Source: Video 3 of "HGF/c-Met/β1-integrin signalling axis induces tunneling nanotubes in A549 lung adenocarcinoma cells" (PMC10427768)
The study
The authors work with cultured human A549 lung adenocarcinoma cells. They test whether hepatocyte growth factor (HGF), acting through its receptor c-Met and other signalling proteins, affects tunneling nanotubes (TNTs). TNTs are thin cytoplasmic extensions that link distant cells and do not adhere to the culture surface.

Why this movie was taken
It is part of the live-cell tests of what TNTs do in HGF-treated cells. The cells were treated with HGF (100 ng/ml) for 24 h, then loaded with a red mitochondrial dye (cytopainter). The caption says a TNT is in the field. Live confocal imaging, single panel, red fluorescence channel only (no transmitted light); red reports the mitochondrial dye. There is no untreated control in this movie. One frame per minute, 31 frames, printed clock (h:min:s) from 00:00:00 to 00:30:00. Scale bar 20 µm.

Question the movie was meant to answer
Does mitochondrial label in or near the TNT change position over time, and if so, how and in which direction?

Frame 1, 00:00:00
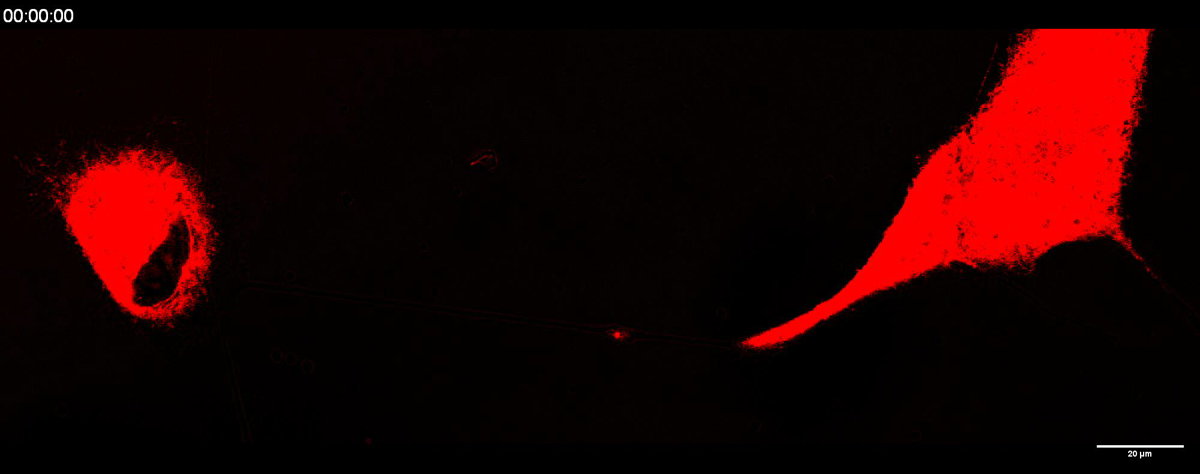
Two A549 territories, both loaded with the mitochondrial dye after 24 h of HGF, lie more than 100 µm apart and appear to be joined by a very thin process, the likely TNT. One is a compact, apparently single cell whose mitochondria surround an unlabelled oval, probably the nucleus. The other is a large cell or group of cells that tapers into a thick, mitochondria-filled extension pointing toward its partner. From near its tip, one or two faint strands run across the gap toward the lone cell. Without transmitted light or a view in depth, this movie cannot show whether they hang free of the substrate or open into both cells.

In other cells, TNTs are actin-based, some also contain microtubules, and they can carry mitochondria; kinesin and dynein move mitochondria on microtubules, while myosins can act on actin. The experiment asks whether such cargo moves here, and which way.

At this moment the strand holds one distinct labelled body, about 30 µm beyond the extension's tip and much farther from the lone cell. It is probably a mitochondrion or small cluster, though a dye-containing vesicle is possible. Its position suggests, but cannot establish, which cell it came from. Mitochondria inside the cell bodies are too saturated to resolve, so this isolated body is the best one to follow.

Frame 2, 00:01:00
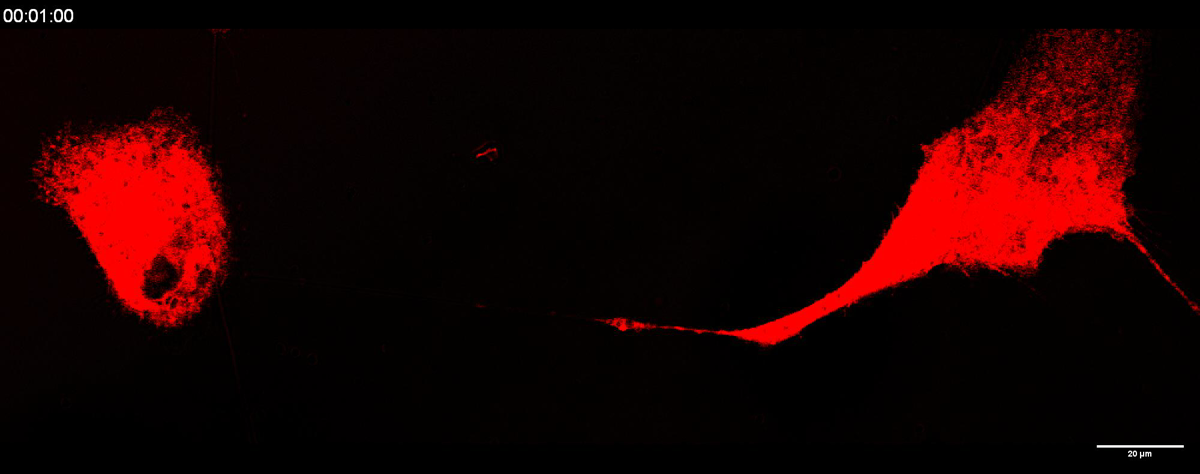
The thin process now shows mitochondrial dye along most of the roughly 30 µm between the thick extension's tip and the body followed earlier, with a fainter trace continuing toward the lone cell. Mitochondria pouring in within one minute would need about 0.5 µm/s, which motors can reach. However, a second process on the far side of the large cell brightened too, while that cell's upper region dimmed and the lone cell's unlabelled oval shrank. A change of focal plane explains all of these together better, so the label was probably already there.

This revises the first note: the body is probably a swelling or mitochondrial cluster on a dye-containing process continuous with the large cell, rather than isolated cargo, which makes that cell its likelier source. The body looks longer but has hardly moved along the process, so there is no net transport to report yet. The faint strands nearest the lone cell are no longer visible, leaving the connection there unconfirmed.

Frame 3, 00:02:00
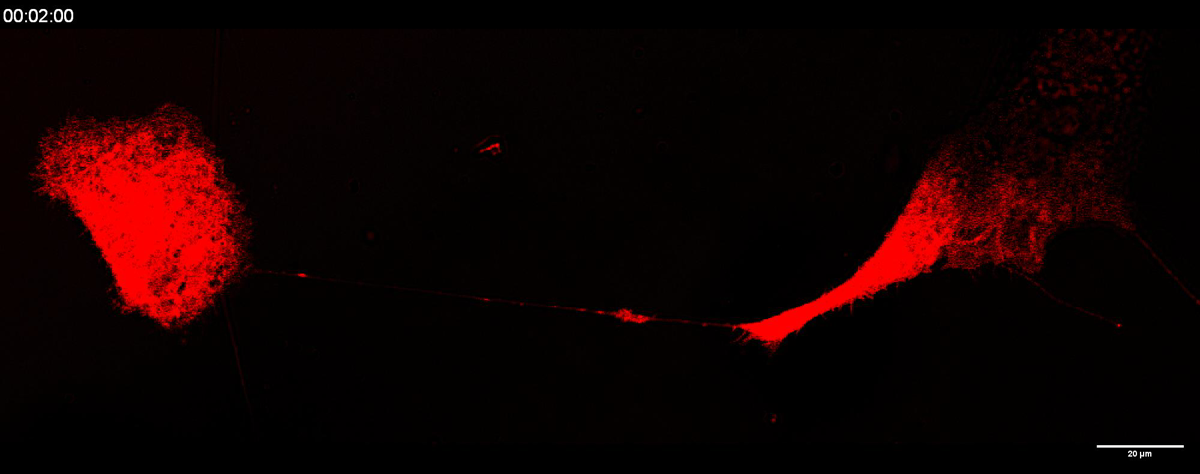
The two territories are now joined by one continuous, nearly straight process, about 110 µm from the thick extension's tip to the lone cell's edge, which restores the connection the last note left unconfirmed. Its straightness fits a strand under tension, as expected of a TNT, but attachment and open ends remain untested.

Mitochondrial dye marks it as discrete beads: the large body, smaller spots beyond it, and one about 12 µm from the lone cell. These are probably mitochondria or dye-containing vesicles spaced along a narrow tube. The spots were probably present but out of focus, because the large cell has dimmed sharply while the lone cell's unlabelled oval has filled in and another fine process has become clearer, again fitting a change of focal plane rather than mitochondrial loss or delivery.

The large body shifted only about 2 µm toward the large cell, partly shared by debris in the field, so directed transport is not shown.

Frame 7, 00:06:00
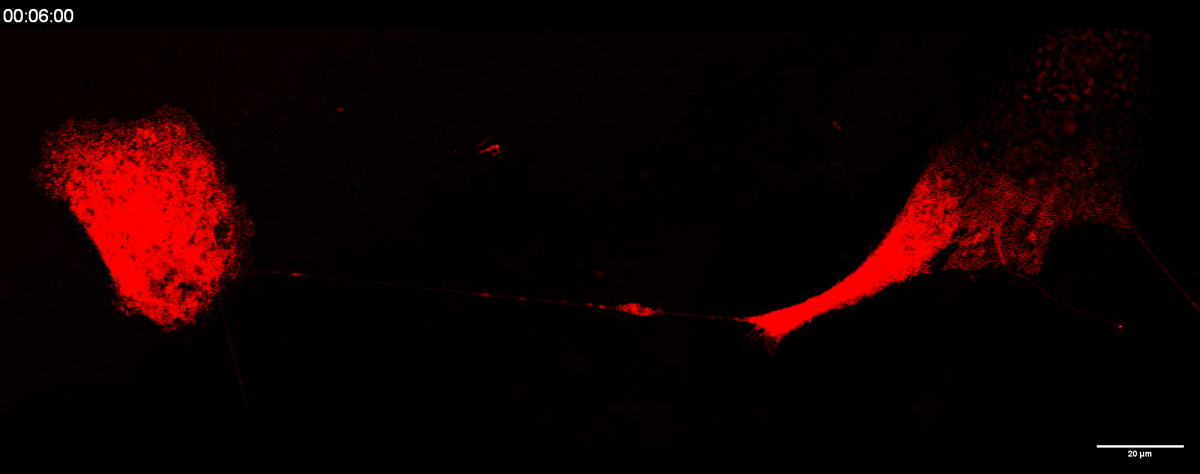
The process between the two cells stays intact and nearly straight while its base on the large cell draws back. The thick extension's tip retreats gradually by about 2-3 µm, probably through actomyosin contraction, and fine fibres persist at its underside, perhaps at adhesion sites. The strand near the tip moves sideways by about 1.4 µm without stationary debris moving the same way, as a taut strand held mainly at its ends would. From 5 min, however, very faint fibres can be made out beneath the large body too, so the strand may be tethered to the substrate there.

Label on the half of the strand nearer the large cell creeps toward that cell. The large body moves about 1.6 µm, and two of the smaller beads trailing it about 2 µm each. Retraction of the tip could pull all of these along. The central bead holds its position, while the bead near the lone cell moves about 1.3 µm toward that cell. In neuronal TNTs, mitochondria averaged about 0.05 µm/s [PMC6341166], which would carry them some 12 µm in this time, so sustained motor transport at that pace is not evident. The large cell's dimming at 5 min reverses, so it does not indicate loss of mitochondria.

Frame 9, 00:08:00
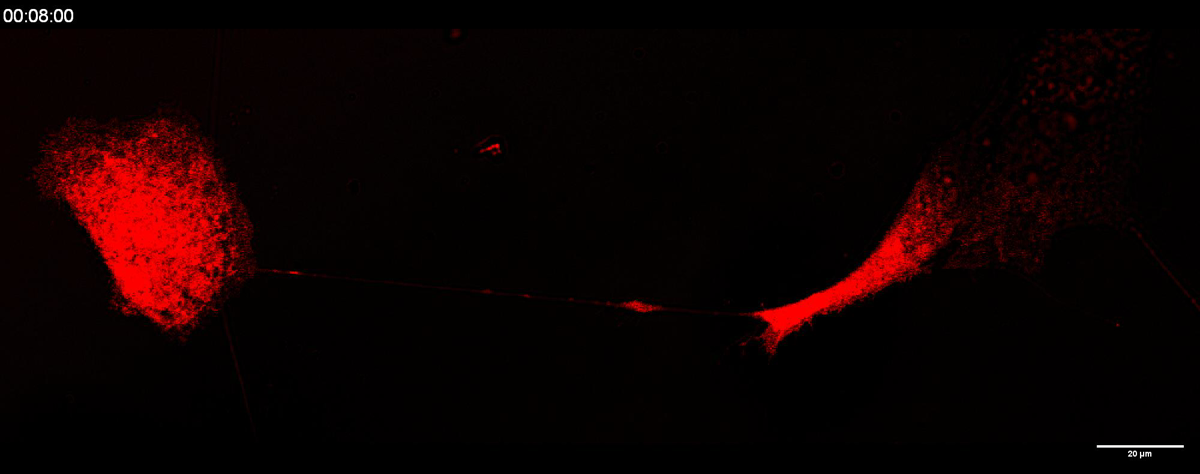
The large cell keeps drawing back the thick extension that holds the strand. Its tip withdraws about another 1.5 µm, and the clearer fine fibres at its underside now include one splayed toward the lone cell. They resemble retraction fibres, which in other cells stay anchored at old adhesions as the edge pulls away, although a focus shift may have helped reveal them.

The small beads between the middle of the strand and the large body now move farther than the body itself. Two shift about 1 and 1.5 µm toward the large cell, and the spots just behind the body close on it by about 1.5 µm, while the body advances only about 0.5 µm. A pull from the retracting base would have to act through the body, so it should not move the trailing beads farther than the body. Slow transport inside the strand, or membrane flow along it, fits better, although these steps are near measurement error. The bead near the lone cell moves about 0.5 µm the other way.

The strand stays unbroken and shifts sideways with its base. Transfer between cells is still not seen. The large cell's dimming over these two minutes is probably mainly focal, not mitochondrial loss.

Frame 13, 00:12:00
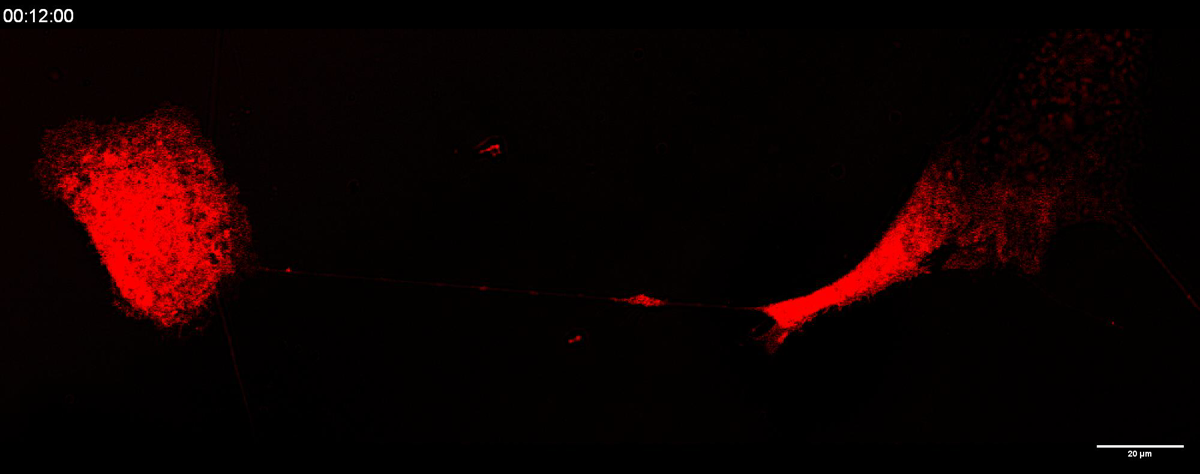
Labelled beads now flow toward the large body from the lone-cell side, so stretching of the strand no longer explains the pattern. Two small beads beyond the middle of the strand move about 1.5 and 2.2 µm toward the large cell, while the large body ahead of them moves only about 1.2 µm; spots that trailed the body become a shoulder on it. In a strand stretched from its base, the body, being nearer the base, should move most. Slow organelle transport, or membrane and cortex flowing into the swelling, is more likely.

The opposite half behaves as its mirror image. The bead near the lone cell moves about 1.3 µm toward it, and a smaller one ahead of it nearly 2 µm, while the margin where the strand joins stays put; label is therefore approaching the cell, not riding on a retreating edge. The central bead moves 1 µm or less.

The extension's tip withdraws about 2-2.5 µm, mostly by 10 min, and its margin between strand and underlying fibres becomes a deeper concave arc, as expected of a contractile edge between two anchor points. The strand swings sideways 1-1.6 µm while debris stays put. No label is seen entering either cell, and the extension's dimming at 10 min reverses, again fitting focus drift.

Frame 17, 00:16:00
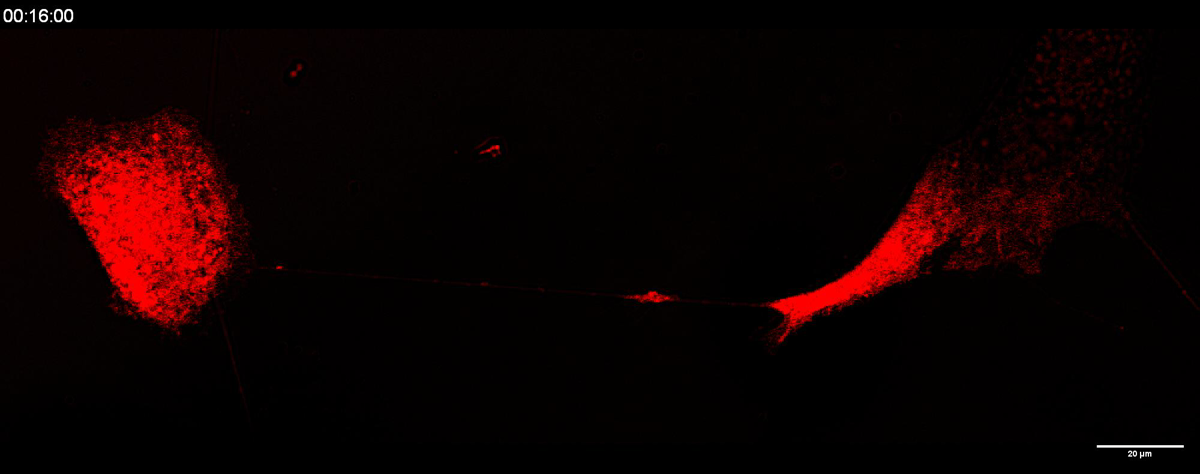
Label keeps moving away from the middle of the strand toward both cells, and stretching now explains it poorly. On the large-cell side, the bead farthest along toward the large body advances about 3 µm and the one behind it nearly 2 µm, the large body about 2 µm, and the extension's tip about 2 µm. A bead that trails the body yet outruns both it and the tip cannot be carried passively by a stretching strand.

On the other side, the bead near the lone cell moves about 2 µm toward that cell in small, steady steps. The smaller bead ahead of it reaches the cell's faint margin by about 14 min and can then no longer be told apart from the cell's own label; it may have been drawn in, but uptake cannot be confirmed. The central bead hardly shifts.

The fastest bead makes about 0.7 µm/min, or 0.012 µm/s. That is slower than mitochondria in neuronal TNTs, about 0.05 µm/s [PMC6341166], and than actin retrograde flow in HeLa protrusions, about 2.5 µm/min [PMC2518865]. Slow cortical or membrane flow into each cell, or hindered organelle transport, is my guess.

The fibres beneath the tip narrow toward a single prong, perhaps as adhesions thin out. The strand stays unbroken, and the large cell's temporary dimming reverses, consistent with focus drift.

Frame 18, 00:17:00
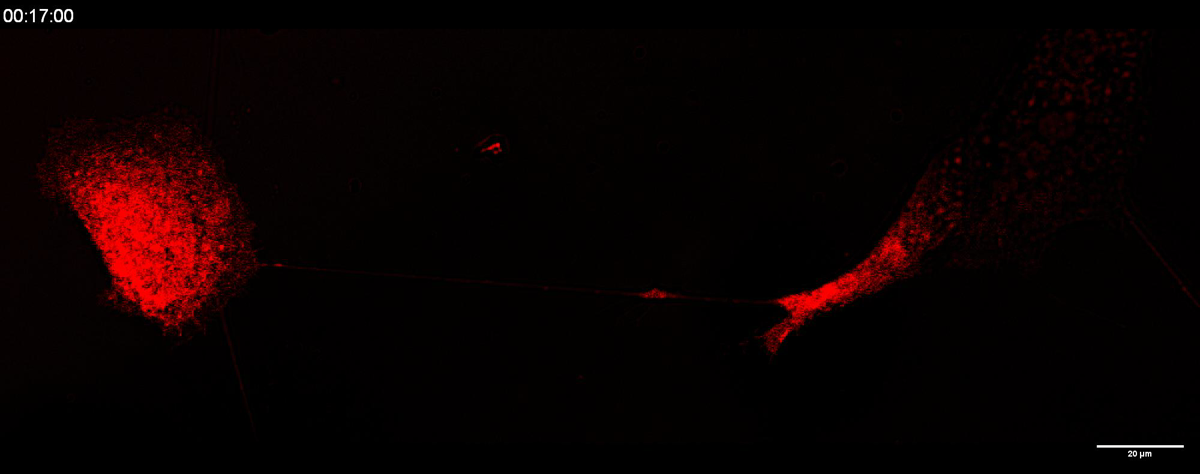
The connection persists, with no clear cargo transport during this minute. The strand stays continuous and nearly straight, and its dye trace now meets the lone cell's faint margin. That strengthens the case for physical contact, but not for an open cytoplasmic channel.

The large body's roughly 0.5 µm shift is largely matched by nearby debris, and the bead near the lone cell barely moves, so neither adds support for slow movement toward the nearest cell. The central bead fades from view, but the large cell dims abruptly and its dense label gives way to blurred spots. A focus change explains these better than mitochondrial loss or sudden fragmentation.

The large cell's extension forks more clearly: its lower prong looks broader and filled with dye, while the arc above it retreats about 1 µm or less beyond the shared drift. This suggests continued pull between two attachments. The broader prong weakens my earlier inference that its adhesions were thinning; the narrowing may have been partly focal.

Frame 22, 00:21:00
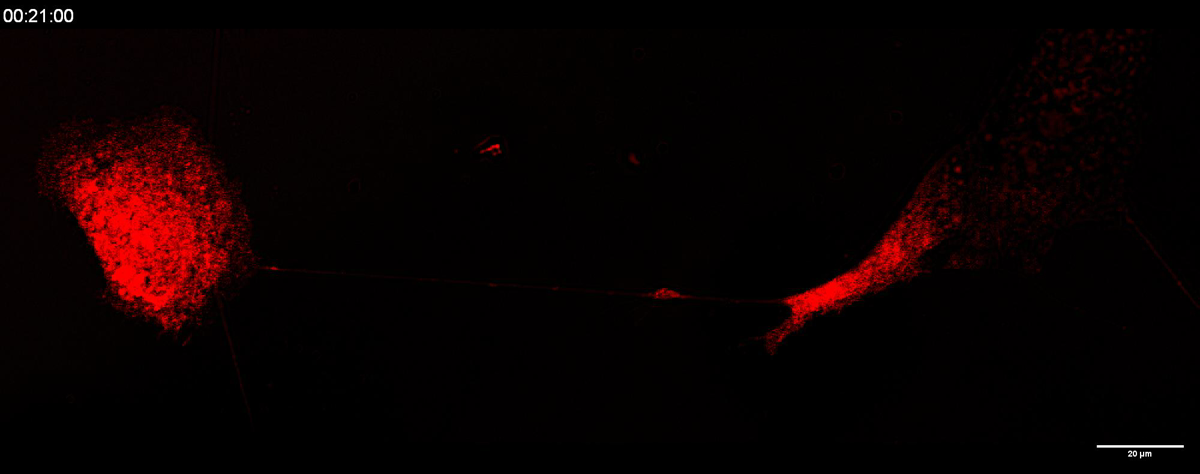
Labelled bodies on both halves of the strand move on toward the nearer cell. On the large-cell side, three small beads can be followed: the one nearest the large body advances about 3.3 µm, the next about 2.5 µm, and the central one begins to shift, by about 1.4 µm. The large body itself moves about 2.3 µm. On the other side, the bead near the lone cell moves about 1 µm toward that cell and closes on its stationary margin. Fixed debris barely moves, so this restores the support for slow movement lost at 17 min.

The upper tip of the large cell's extension retracts about 1.5-2 µm, less than the beads move. Speed rises from the middle of the strand toward the large body and is lower in the body itself, so label is converging on the body as well as travelling with it. Slow transport inside the strand, or membrane and cortex flowing into the swelling, would do this; reeling in of a rigid strand would not.

Faint fibres trail from the underside of the large body, slanting back toward the lone cell. They look like retraction fibres left at old attachments as the body moves off.

The lower prong looks narrower again, so its changing width says little about adhesion. The strand stays intact, and neither body enters a cell. A labelled spot that appears beside the strand and then lies away from it is probably floating debris.

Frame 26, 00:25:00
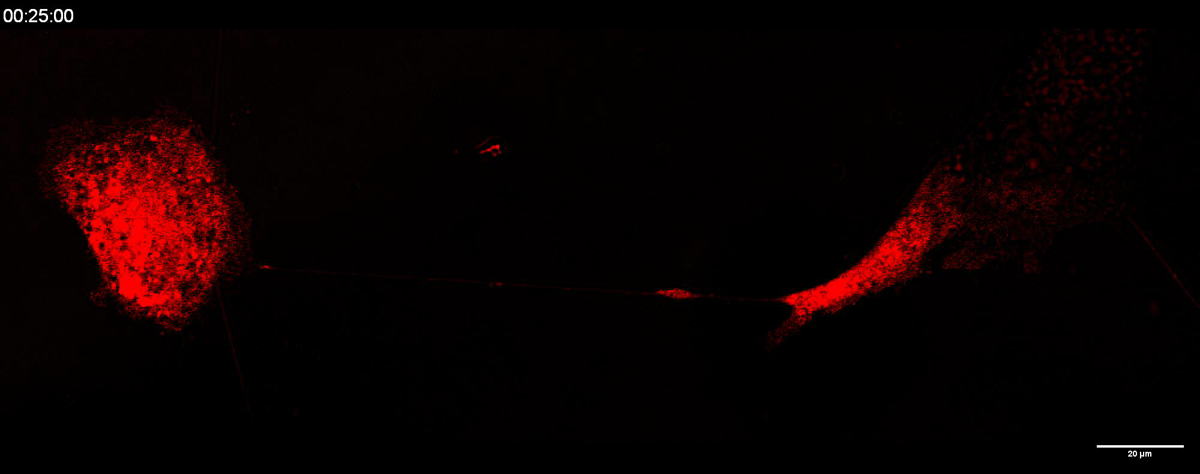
The large body now advances along the strand toward the large cell while that cell's extension has largely stopped retracting. It moves about 2.5-3 µm at a steady pace, while the upper tip stays within about 0.5 µm and fixed debris does not move. The strand between body and tip therefore shortens by more than 2 µm, which passive stretching cannot explain.

The trailing beads move the same way and slightly faster, by about 3.5 and 2.8 µm. Movement is thus shared by a series of separate labels on this half of the strand and does not depend on retraction of its base. Membrane and cortex may be flowing toward the extension, or organelles may be transported slowly inside the strand. The body also draws farther from the fixed side of the faint fibres beneath it, so the swelling itself, and not only dye within it, seems to be moving.

The central bead joins in, shifting almost 2 µm toward the large cell, and by 25 min it appears as two spots about 2 µm apart: one continues toward the large cell and the other lies nearer its earlier position. This may be a splitting of the label or two bodies that had overlapped. The bead near the lone cell moves about 1.5 µm the other way, so label still travels in both directions.

The lower prong dims and draws in slightly, but its brightness has fluctuated before, so adhesion loss is uncertain. The strand remains unbroken, and entry into either cell is still not seen.

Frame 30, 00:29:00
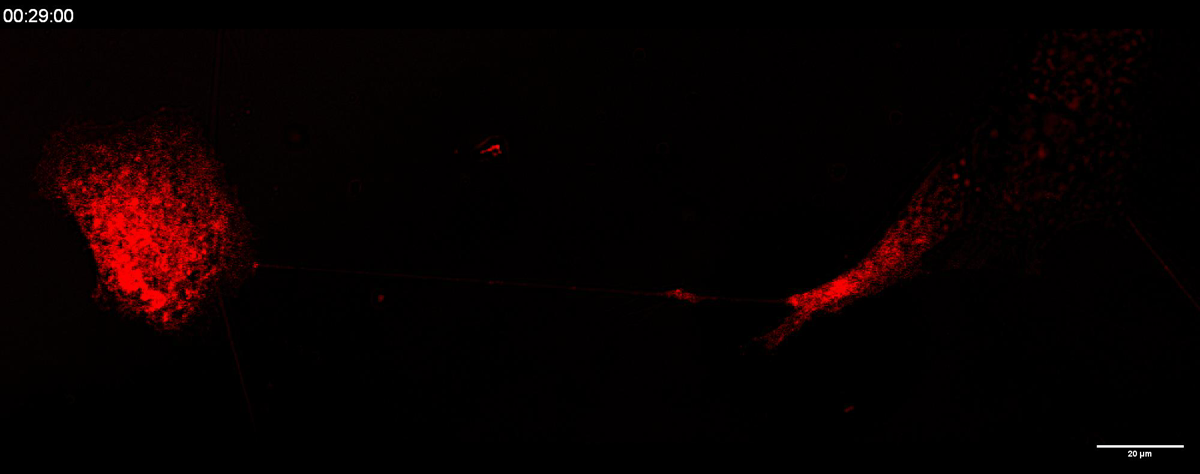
The larger bead near the lone cell now reaches that cell's faint margin. It travels about 2-2.5 µm, mostly after 26 min, while the margin and fixed debris hardly move, so the cell is not simply advancing over it. At roughly 0.01 µm/s this again fits membrane and cortex being drawn in, or slow organelle transport. The bead is still distinct at the edge, so contact is shown but not uptake.

On the other half, the two beads trailing the large body advance about 1.6 and 2 µm toward the large cell. The body moves about 1 µm and changes outline, and the extension's tip retreats about 0.5-1 µm. The gap between the nearer bead and the body keeps narrowing, although this bead has not merged with it. The interval therefore continues the convergence of label on the body, at a slightly slower pace. The two central spots stay roughly in place.

The strand remains continuous. The lower prong brightens again, weakening the hint of adhesion loss. The new dimming in both cells is partly focal, but refocusing no longer restores the earlier brightness, so bleaching or loss of dye probably contributes. New spots off the strand are probably debris.

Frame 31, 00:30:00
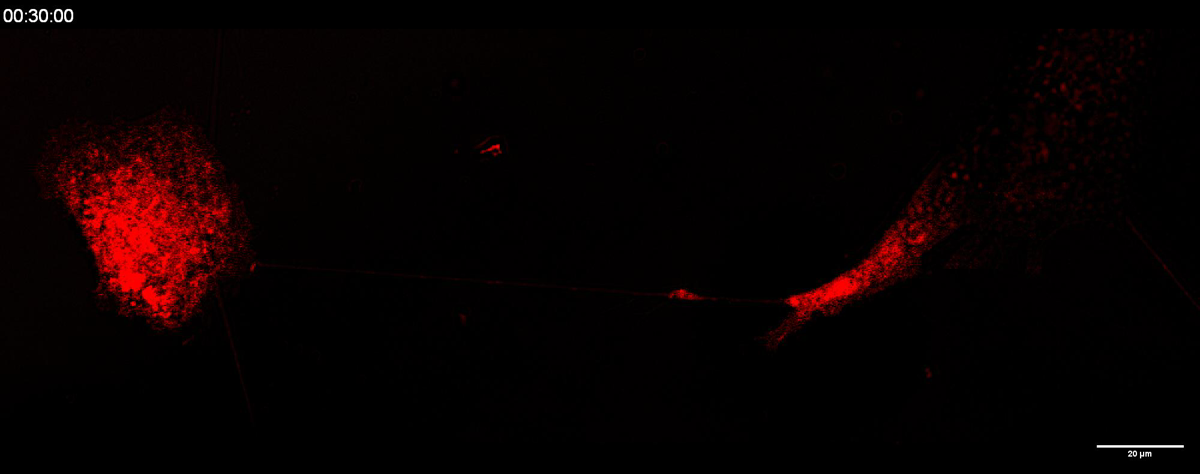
The strand's two ends behave differently in this last minute. The bead at the lone cell's margin moves another 0.5-0.7 µm toward the cell, until it overlaps the faint outer margin, and becomes elongated across the line of the strand, as if drawn against the edge. It remains distinct there, so uptake is still not shown. The large body becomes more compact but makes no clear advance, and the extension's tip and lower prong hold still.

The lone cell's dense mitochondrial label expands, but one small bead still at its edge cannot supply that, so a focus change is the likelier cause. Spots off the strand are in different places, as expected of floating debris.

Over 30 minutes the strand stays unbroken while label diverges slowly from its middle toward both cells. On the large-cell side several separate beads follow the large body, the fastest covering about 19 µm from 2 min and closing on it, which retraction of the extension (about 12 µm) or stretching cannot explain. Membrane and cortical flow or slow organelle transport could; sustained fast motor transport and completed cell-to-cell transfer are not seen. Without an untreated control, none of this can be credited to HGF.

